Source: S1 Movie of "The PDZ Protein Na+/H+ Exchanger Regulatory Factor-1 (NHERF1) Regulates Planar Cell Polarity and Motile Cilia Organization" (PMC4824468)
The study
The authors compare wild-type mice with mice lacking NHERF1 (Slc9a3r1) and examine the ependyma, the ciliated epithelium lining the brain ventricles, whose motile cilia move cerebrospinal fluid.

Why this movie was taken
It is a functional test of ependymal cilia. Fresh brain slices (about 1 mm thick; 28-day-old mice) exposing the third ventricle were kept in clear medium, and 2 µl of a suspension of 1 µm fluorescein-labelled beads was added within the ventricle. Bright spots are beads, used as tracers of fluid movement; tissue and cilia are not labelled. Fluorescence microscope, 20X water-immersion objective. Three labelled panels: left, wild-type slice poisoned with azide to stop ciliary motion (negative control, "wt+azide"); middle, untreated wild-type ("wt"); right, NHERF1 knockout ("knockout"). The panels are separate slices. Timing is uncertain: the caption says 1 s between images, a related figure uses 0.1 s steps, and recordings lasted up to 60 s. No clock or scale bar is visible.

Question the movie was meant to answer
How do the beads move in each of the three preparations, and do the panels differ?

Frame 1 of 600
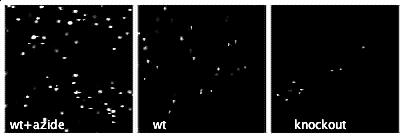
Ependymal cells line the third ventricle as a single epithelial sheet, and each multiciliated cell carries a tuft of motile cilia on its apical surface. Axonemal dyneins burn ATP to slide microtubule doublets and bend each cilium. When the tufts beat in a shared direction, set by basal body orientation, they drive cerebrospinal fluid along the wall. NHERF1 is an apical PDZ scaffold that in other epithelia links membrane proteins to ezrin and the actin cortex, so its loss could plausibly disturb how cilia are anchored, aligned or numbered.

The cilia and tissue are unlabelled here, so the 1 µm beads report only what the fluid does. Azide blocks mitochondrial cytochrome oxidase and should starve dynein of ATP, leaving Brownian motion and any passive drift as the baseline for judging the untreated wild-type and knockout slices.

A single frame cannot show flow, so the ciliary state of all three slices is still unknown. Beads are abundant in the azide-treated ventricle, fewer in the wild type and sparse in the knockout, but this could reflect uneven loading, focal depth or earlier clearance, and is not evidence about beating. Dimmer, softer beads probably lie out of focus, at other depths in the fluid.

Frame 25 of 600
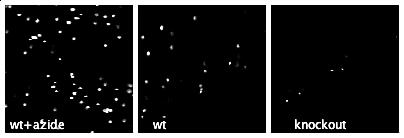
The untreated wild-type ependyma is driving a fast stream. Beads in the central and lower ventricle run right and up beside a bead-free region, probably the tissue wall, many crossing 2-3% of the field width per frame and gaining speed as they go. Farther from that border the fluid is slower: some beads barely creep, and those on the left slide leftward. Beads brighten and fade as they pass, so fluid also carries them through the focal plane. One small clump stays put, probably stuck to tissue. Brownian motion would not carry 1 µm beads this way, so dynein-powered beating is the likely source.

In the azide-treated slice, the pattern stays recognisable, with a typical shift near 0.1% of the field width per frame, a fair baseline for diffusion and residual drift.

The knockout is mixed. Two or three beads hold their places and are probably stuck. Two others at the lower left move right and slightly up in sustained steps, several times the typical azide pace though slower than the wild-type stream. Some directed flow therefore exists here without NHERF1, but with so few beads its source is unknown. Weakened beating or passive flow would look alike.

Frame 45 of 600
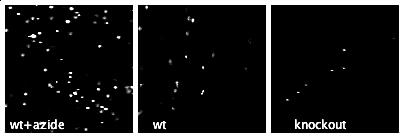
The untreated wild-type ependyma keeps the fluid in organised flow, and this flow has structure. Beads in the central and lower part of the ventricle rise along nearly parallel paths, those farther up on the left bend leftward, and some on the right veer up and right. Neighbours sharing smoothly turning paths implies bulk flow rather than diffusion. The spreading paths could reflect differently oriented ciliary fields or recirculation in the slice. The clump only jiggles in place, as a tethered bead would.

The azide slice keeps most of its pattern, with a slow, partly leftward drift, well below the faster wild-type tracks, consistent with stalled cilia.

In the knockout, the persistent beads barely move, less than many azide beads, so they are probably stuck to tissue and say little about flow. Soon after frame 25, however, a bead in the upper ventricle, far from these, crosses right and up for four frames at about 2% of the field width per frame before leaving focus. That is more than three times the fastest bead followed in azide and lies within the wild-type range. At least some fluid is therefore moving quickly in this slice, although one bead cannot say what drives it.

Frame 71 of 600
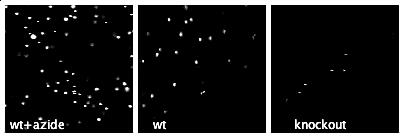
The untreated wild-type ependyma keeps fluid moving and is now bringing fresh tracers into view: the beads have become more numerous and more widely spread. A bright aggregate sharpens in the lower ventricle and is gone a few frames later, as expected if the current carries it through the focal plane. The flow also has a speed gradient. Beads closest to the bead-free region climb in the longest steps, those in the central stream follow more slowly, and those on the left turn aside in much shorter ones. Flow that is fastest beside its boundary and fades into the lumen is what beating tufts on a wall would produce, if that border is the ependyma. The tethered clump stays, as does a faint bead to the right.

Azide-treated fluid still only creeps, unevenly and mainly leftward, while its largest bead stays put.

In the knockout, most persistent beads hold their places along a line, perhaps a tissue edge. Two beads just above the line's upper part each move right and up for several frames, one after the other, and a third farther out edges right, all faster than azide beads usually move. Directed flow therefore continues beyond the held beads, slowly close to them, and the stuck beads understate it.

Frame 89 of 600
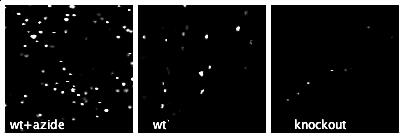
The untreated wild-type ependyma keeps its current going, and the stream's branching is now clearer. Beads rising from the lower ventricle veer right as they climb. One in the upper centre runs rightward in lengthening steps, while neighbours to its left barely creep, some drifting leftward. The rising flow therefore seems to divide, with slow fluid near the split. Farther up, blurred beads sharpen while moving right and slightly down, so fluid also crosses the focal plane. Differently directed ciliary fields or recirculation in the open slice could both produce this. The tethered clump remains.

Azide-treated fluid still only creeps, and its largest bead holds its place.

In the knockout, most of the lined-up beads stay put or dim. Beyond them, three different beads each travel rightward for three or four frames, at about 1% of the field width per frame, before leaving focus. Two of these are in view together, so they are not one bead reappearing. Their common direction, and a speed about twice that of the fastest azide beads, show flow rather than focus changes alone. It is slower than the wild-type stream, and the held line beads do not feel it.

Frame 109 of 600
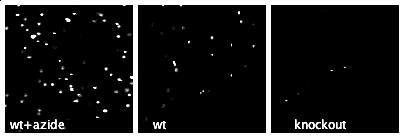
The wild-type ependyma maintains a divided current, and fluid slows as it nears the split. A group of beads rising on the left bunches as its steps shorten. Above it, two beads curl slowly leftward, while one just below creeps up and right. In the upper centre, one bead leaves the slow zone rightward in broadly lengthening steps, while a neighbour lingers behind. Other beads descend from the upper right, so rising and descending fluid probably meet around a near-stagnation point and escape sideways. Opposing ciliary fields or recirculation could produce this. The tethered clump confirms that the tissue is not drifting.

Azide-treated fluid keeps its slow, mainly leftward creep around a fixed large bead.

In the knockout, a new bead above the line moves right and slightly up for about ten frames, near the top of the azide speed range, then fades. High in the ventricle another bead steps rightward several times farther per frame, but is seen in only two frames. The lined-up beads mostly hold position or fade. Moving fluid is therefore present, apparently slower near the line and faster away from it, though the tracers are too few to show a continuous stream.

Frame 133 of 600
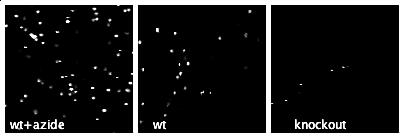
The wild-type ependyma keeps feeding the divided current, and a pair of beads now shows the split directly. They rise together out of the left-hand group, lose most of their upward speed, then separate, one edging left and the other right, while more beads climb in behind them. This strengthens the near-stagnation-point reading, since uniform drift would not part neighbours in opposite directions. Farther left, beads leave leftward, some sinking slightly. In this slow zone some beads move little faster than azide beads, so low speed at one spot does not mean idle cilia; it may simply be where opposing flows meet.

Azide-treated beads still creep mainly left, at unequal speeds, around the fixed large bead.

In the knockout, a bead high in the ventricle moves right and up for four frames at about 2% of the field width per frame, like the earlier fast bead there. Nearer the line, one bead beyond its upper end sharpens, creeps up and right, then fades. New beads at the lower end hardly move once visible, perhaps settled on tissue. The same direction recurs at very different speeds, so the fluid is probably sheared, slow beside the line and faster in the lumen. Its driver, ciliary or passive, is not visible.

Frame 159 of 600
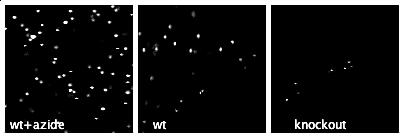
The wild-type ependyma is sustaining a steady flow pattern. A bead from the rising left-hand group slows, bends right and then leaves in lengthening steps, and a second follows almost the same route moments later. A third, well to the right, hardly moves at first before also accelerating rightward, so the slow zone is broad rather than a single point. Beads left of it creep leftward, and the string of risers disperses into a band across the upper ventricle as fewer arrive from below. Repeated paths imply stable forcing, probably by consistently oriented tufts, though recirculation may shape them. A bead beside the tethered clump is gone by the end, perhaps swept off or out of focus.

Azide-treated fluid only creeps, as before.

In the knockout, two beads at the line's lower end edge rightward in small steps, while others hold still. Far from the line, two more beads cross the upper ventricle within a few frames of each other, both right and up at about 1.5-2% of the field width per frame, then leave focus. Fluid away from the line thus moves several times faster than any azide bead followed here, and in a consistent direction. Whether knockout cilia drive it cannot be read from beads alone.

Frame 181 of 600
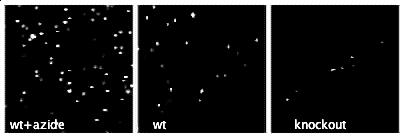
The wild-type ependyma keeps driving the same divided flow. A bead starting near the split travels rightward, its steps roughly doubling as it leaves, and two beads just below it take faster exits. Another lingers in the slow zone, and beads farther left drift outward and fade. Along the upper right, several beads sink and bend rightward toward the same exit, showing the descending limb that meets the rising stream. A large bead high in the ventricle brightens without moving sideways, perhaps settling into focus in still fluid or stuck. The tethered clump stays.

Azide-treated beads still creep, but some upper-left ones edge rightward and down, so this residual motion is not uniformly leftward.

In the knockout, neighbours on the line creep a little in opposing directions, which slice drift alone would not produce; weak local flow or loosely held beads would. A bead well above the line moves right at about 1.5% of the field width per frame and leaves focus. A different bead near the right then only inches along, so slow and fast fluid coexist away from the line. The rightward transport seen earlier recurs, still without enough tracers to outline a stream.

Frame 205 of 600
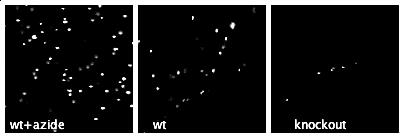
The wild-type ependyma keeps its divided current running and feeds it a fresh batch of tracers. Beads in the upper ventricle move right and down with lengthening steps, while beads newly risen from below now line the same right-hand exit, so descending and rising fluid appear to share one outflow. A large aggregate there sharpens from a blurred ring to a compact spot as it moves, confirming that fluid also crosses the focal plane. The slow-zone bead creeps rightward and fades. The large high bead inches downward, so it sits in nearly still fluid or is loosely held; the tethered clump remains.

Azide-treated fluid still only creeps around its fixed large bead.

In the knockout, two beads well away from the line travel right and slightly up side by side, each at nearly 2% of the field width per frame, for four frames before leaving focus. A third steps the same way near the upper edge soon after. A bead arriving at the line moves right far more slowly. Two neighbours moving together at one speed indicate bulk flow, which focus changes or diffusion would not give. The fluid is therefore carried rightward in the lumen and slowed near the line, so the held beads understate it.

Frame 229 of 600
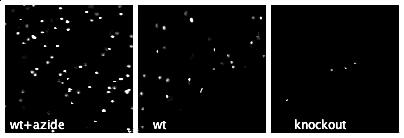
The wild-type ependyma goes on propelling fluid through the same right-hand exit, with the speed-up now clear. A bead leaving the slow zone moves right and down, its steps more than doubling, while one ahead of it follows a roughly parallel accelerating path. The large aggregate also gathers speed before it is lost near the right edge. New beads then appear lower down and are strung out toward this exit, as more tracers enter from below at the left. Steady ciliary forcing would keep restoring this pattern. The large high bead creeps slowly downward and brightens, which favours settling in nearly still fluid over firm attachment. The tethered clump stays.

Azide-treated fluid still only creeps around its fixed large bead.

In the knockout, three line beads and one near the lower end barely shift. A bead left of the line's middle moves right and slightly up for about ten frames, faster than any azide bead followed here, and fades, retracing almost the path of an earlier bead. One bead at the upper right steps right faster still. The repeated route suggests a persistent current. The held beads are probably attached to tissue and cannot show how strongly the cilia beat.

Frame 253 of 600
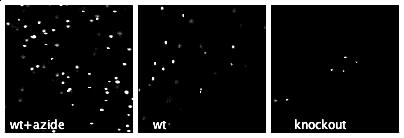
The wild-type ependyma sustains the divided flow while the supply of tracers turns over. A bead in the upper ventricle starts slowly, then leaves rightward and slightly down in lengthening steps, while beads lower in the same exit cross the field much faster. On the left, newly risen neighbours part again: one edges left, another climbs away rightward, a third slows between them, and one farther out sinks leftward. The same routes recurring with different beads favour continuous ciliary forcing over a lingering current from bead injection. The large high bead stops creeping and dims nearly in place, probably leaving focus in slow fluid. The tethered clump holds.

Azide-treated beads still creep unevenly, mostly left.

In the knockout, one bead above the line and one at the lower left brighten almost where they first appear, as slow settling into focus would produce, rather than sweeping in sideways. The middle line bead edges left and down while the one at its upper end edges right, so only slight local motion is evident near the line. No bead passes through the open fluid above it in this interval, so the faster rightward flow seen before is neither confirmed nor contradicted here.

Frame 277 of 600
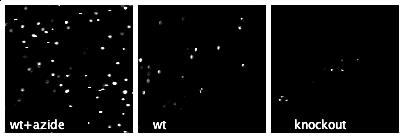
The wild-type ependyma keeps its flow strikingly reproducible. One bead leaves the slow zone rightward in lengthening steps, and a second retraces nearly the same path about 16 frames later, speeding up similarly. Two more follow behind, also gaining speed. Such repeatability argues for steady forcing, presumably by consistently oriented cilia. At the upper right, two beads sink one after another, supporting the descending limb, while beads at the far left still exit leftward. The tethered clump stays.

Azide-treated beads still creep, mostly left.

In the knockout, a bead left of the line appears, edges right in small, similar steps and dims, and another at the lower left creeps right and slightly up toward a stationary neighbour. Because nearby line beads hold still, slice drift cannot explain this. The first covers ground about six times faster than typical azide creep, though far slower than the wild-type exit; the second is near azide pace. Beside the line the fluid therefore has a weak rightward current, in the direction already seen in the open fluid. Residual ciliary beating could drive it, but passive flow remains possible.

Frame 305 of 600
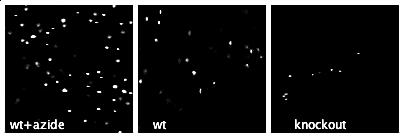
The untreated wild-type ependyma still drives the divided flow. In the upper ventricle a blurred bead sharpens, then leaves right and slightly down in steps that roughly double, repeating the earlier exit route. A bead farther left sinks a little and then nearly stalls, while one at the left edge slides out leftward and down. On the right, however, a bead holds almost still throughout as others appear and leave around it. It is probably tethered, like the lower clump, so a stationary bead need not mean stationary fluid, a caution that also applies to the knockout.

Azide-treated beads still creep unevenly around the fixed large bead.

In the knockout, the middle line bead holds still, but beads nearer both ends inch upward and another edges right before fading, so only some are firmly held. Two off-line beads appear together. The one on the left travels right and slightly up for five frames at about 1.3% of the field width per frame; the one at the upper right moves more slowly, also rightward. Both then leave focus. A further bead left of the line follows the same heading. Directed flow is present without NHERF1, slower than the wild-type exit stream but well above azide creep.

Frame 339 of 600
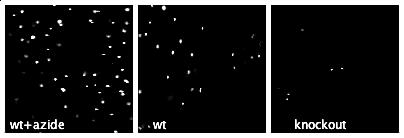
The untreated wild-type ependyma keeps its divided flow supplied: beads climb rightward on a diagonal past the tethered clump, and a fresh batch fills the upper left by the end. Slow fluid persists between the branches. One bead high in the ventricle only inches downward, another edges right and slightly up before fading, and one at the left edge sinks outward. The right-hand bead I called tethered may now be inching up and right, so slow fluid could also have held it.

Azide-treated beads still creep, mostly left.

In the knockout, the rightward current gains support. A bead left of the line runs right and slightly up for about ten frames at nearly 1% of the field width per frame, and others close to the line creep the same way more slowly. Two line beads barely move, so slice drift is not the cause. Farther out, three beads cross briefly, all rightward, at about 1-2% of the field width per frame, the one in the upper left fastest. Creep beside the line overlaps azide speeds, but these outer beads do not. Some propulsion therefore seems to remain, although beads alone cannot exclude a passive current in this slice.

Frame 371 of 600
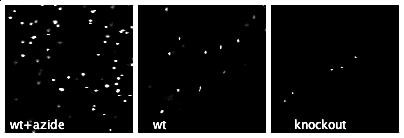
The untreated wild-type ependyma keeps driving fluid through its rightward exit, and beads of different size gather speed together. A large aggregate appears in the upper ventricle and moves right and slightly down in a lengthening step before it is lost; a small bead follows nearly the same route, its steps roughly tripling. Size-independent motion fits bulk flow rather than settling. Another bead speeds up along a lower path, right and slightly up, while its neighbour to the left barely creeps in the slow zone. The right-hand bead I suspected was tethered is gone, so slow fluid may have held it, although focus loss is possible.

Azide-treated fluid still creeps, mostly left.

In the knockout, the lower-left pair slowly separates, one bead edging right and up, the other left, while two line beads hold. Local forces, not slice drift, must part them, but weak flow or diffusion could suffice. At the upper right, one off-line bead shifts only slightly before fading, at azide-like speed, while another briefly moves right about three times faster. Flow beyond the line is thus uneven here, and slower than in the upper-left lumen earlier.

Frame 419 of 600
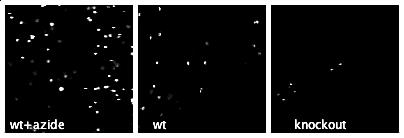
The untreated wild-type ependyma keeps the divided flow running, and two beads now show how fluid converges on the exit. They start in the slow zone, one well above the other, and travel rightward together in steps that grow several-fold while the vertical gap between them shrinks to about a third. Fluid squeezed from above and below and drawn out sideways does this, which supports the near-stagnation-point reading. On the left, one bead stays almost in place, so slow fluid remains there. The tethered clump holds.

Azide-treated beads still creep, mostly leftward, around the fixed large bead.

In the knockout, two beads appear in succession above the lower-left pair, and each edges right, also upward, several times faster than typical azide creep. Higher up on the left, one bead crosses right and up for five frames at about 1.7% of the field width per frame, and another moves right more briefly at the upper right. One line bead holds while its neighbour inches upward, so the slice itself is not drifting. The same ordering recurs: held at the line, creeping just above it, faster in open fluid. Residual beating or passive flow could drive this.

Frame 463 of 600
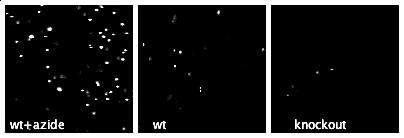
The untreated wild-type ependyma keeps the divided flow going. A bead in the upper left leaves the slow zone rightward in lengthening steps, while another to its left sinks outward in the opposite direction. Fluid high in the ventricle stays nearly still, with one bead only inching along there. The tethered clump holds.

Azide-treated beads still creep, many leftward and down. The fixed large bead edges left by less than its own width, as a held bead might, whereas a second large bead lower in the ventricle is free and drifts left.

The knockout shows its most sustained directed motion near the line so far. Three lower-left beads move right and mostly upward, the fastest persistently across the interval before dimming, covering more ground than the larger azide beads I can follow. Diffusion explains such shared, sustained motion poorly. One line bead stays fixed, so the slice is not drifting. At the upper right a bead moves right for five frames at nearly 1% of the field width per frame, faster than the azide beads. Some knockout cilia may still move fluid, though passive flow could contribute.

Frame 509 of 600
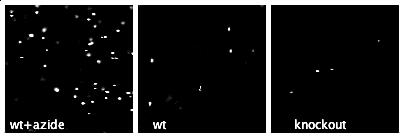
The untreated wild-type ependyma is still drawing fluid out of the slow zone as a stretching stream. Two neighbouring beads start side by side and leave rightward at the same height, and the gap between them grows severalfold because the leading bead is always in faster fluid. Another bead later crosses almost the same stretch with the same step, so the forcing remains steady. High on the right, one bead sinks slowly rightward throughout, tracing the descending limb, while another farther left exits up and left.

Azide-treated beads keep creeping left, some steadily downward too. Such sustained, shared drift without effective beating probably comes from passive flow, so direction alone does not demonstrate active cilia.

Speed is the better test in the knockout. Near the line, the faster lower-left bead slows and fades, its neighbour inches up and right more slowly than several azide beads, and two line beads hold. But two beads in the open fluid cross rightward at the same time, the left one at almost 2% of the field width per frame and the right one at just over 1%, both more than twice the fastest azide bead here. Residual beating is therefore plausible, though an unrelated current in this slice is not excluded.

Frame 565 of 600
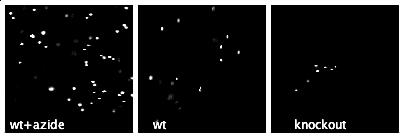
The untreated wild-type ependyma keeps driving its divided flow, here through a lull and then a refill. While tracers are scarce, one bead on the left slips outward and down in small, regular steps. A fresh batch then appears strung diagonally from lower left to upper centre, and shortly afterwards several beads lie on the right-hand exit. The same pattern re-forms with new beads, so the forcing has not run down. The tethered clump holds.

In the azide slice, beads enter from the right and creep left, including a large bead in the lower ventricle that drifts left steadily, while the fixed large bead higher up and some upper-left beads barely move. This residual flow is therefore sheared but passive, presumably without effective ciliary beating.

In the knockout, a bead enters from the left edge and creeps right and slightly up, at about the pace of faster azide beads, while two line beads hold. A bead far to the right shifts only slightly before vanishing, so fluid beyond the line can be slow too. In the upper left, however, a large bright bead or aggregate runs right and up for five frames at about 2% of the field width per frame. Being bright and continuously visible, it is firm evidence of fast local flow.

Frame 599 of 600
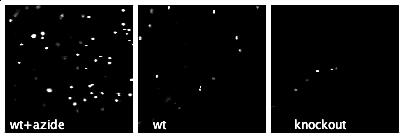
The untreated wild-type ependyma is still propelling fluid at the end of the recording. A dim bead in the upper ventricle sharpens and runs rightward along the familiar exit, while beads high on the left slip outward and one near the top barely sinks in the slow zone. The tethered clump holds. Since both fast and slow regions persist with turned-over tracers, dynein-powered beating probably never flagged.

Azide-treated fluid keeps its uneven, mostly leftward creep; beads part and regroup, as in sheared passive flow plus diffusion.

In the knockout, one line bead edges right in shrinking steps and is lost beside its neighbour, while most others hold or jiggle. High above the line another bead crosses right and slightly up for three frames at almost 2% of the field width per frame.

Overall, a dense, continuous, divided stream appears only in untreated wild type, but the knockout does not match azide: its beads repeatedly cross the open fluid in one direction, faster than any azide bead. NHERF1 loss may weaken or redistribute ciliary propulsion rather than abolish flow, but one slice per condition and few free knockout beads limit this. Unlabelled cilia cannot reveal whether they are fewer, misaligned or beating poorly.

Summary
Ependymal cells lining the third ventricle move fluid when dynein bends their motile cilia and tufts beat in a shared direction. The 1 µm beads report that flow. Six hundred frames fit a 60 s recording at 0.1 s steps, but timing is unconfirmed.

Wild-type fluid is already streaming by frame 25. The fastest beads, at about 3-5% of the field width per frame, run beside a bead-free region that is probably the tissue wall, and speed falls more than tenfold into the lumen. By frames 89-133, rising fluid slows, divides and leaves left or right. New beads retrace the right-hand exit (frames 159, 277, 371). Although tracers thin out, speeds at matched places in the stream do not fall and are about a third higher late on, which favours continuous ciliary forcing over a current left by injection.

Azide-treated fluid creeps mostly leftward throughout, typically 0.1% of the field width per frame and rarely above 0.5%. One large bead stays almost in place; a second, lower one drifts steadily left.

Knockout beads are few. Several hold along a line and others creep right beside it. Farther out, beads repeatedly cross for three to five frames, always rightward and mostly slightly upward, at about 1-2% of the field width per frame (frames 27-30, 111-114, 187-191, 386-390, 551-555).

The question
Untreated wild-type beads travel in a fast, organised, divided stream (frames 45, 133, 277, 419). Azide-treated beads creep slowly (frames 509, 565). Knockout beads fall between: held or slow at the line, but moving in a consistent direction in the open fluid, up to roughly four times faster than the quickest azide beads.

All three panels therefore differ. The knockout lacks the dense wild-type stream, but its fluid is not still. Free beads are scarce and quickly leave focus, each condition is one slice, and speeds were not calibrated. The result fits weakened or altered propulsion without NHERF1, but cannot distinguish missing, misaligned or poorly beating cilia, or a passive current. A separate report found ependymal cilia present but disorganised in NHERF1-deficient mice (PMC4352254).

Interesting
1. Wild-type flow has a slow zone where fluid converges vertically and stretches sideways (frames 133, 419, 509). In mouse third-ventricle explants, directly opposing streams overlie cilia that beat in opposite directions (PMC7017332), so opposing ciliary fields are a realistic cause; recirculation in the cut slice is another. I am fairly confident of the pattern, not its cause. Flow mapping at several depths, followed by basal body orientation staining in the same slice, would test this.

2. The wild-type clump stays put while its long axis changes: nearly upright at first, leaning about 45° toward the stream from roughly frame 60 to 200, then upright again from about frame 240. It may pivot on a tether, perhaps mucus or cilia, under local shear. Confidence is moderate for tethering and low for the tether's identity. High-speed imaging with labelled cilia would help.

3. The two speed profiles are opposite. Wild-type fluid is fastest beside its bead-free border, as wall-driven flow should be. Knockout beads are held at the line, creep just above it, and move faster the farther out they are. If the line is the ependymal edge, that stretch of wall may be acting as a drag rather than a motor, with flow driven from elsewhere. Confidence is good for the gradient, low for the cause, because the edge is inferred and the fast beads may lie at another depth. A membrane dye would locate the wall, and adding azide to the same knockout slice, with denser beads, would show whether its flow needs ATP.

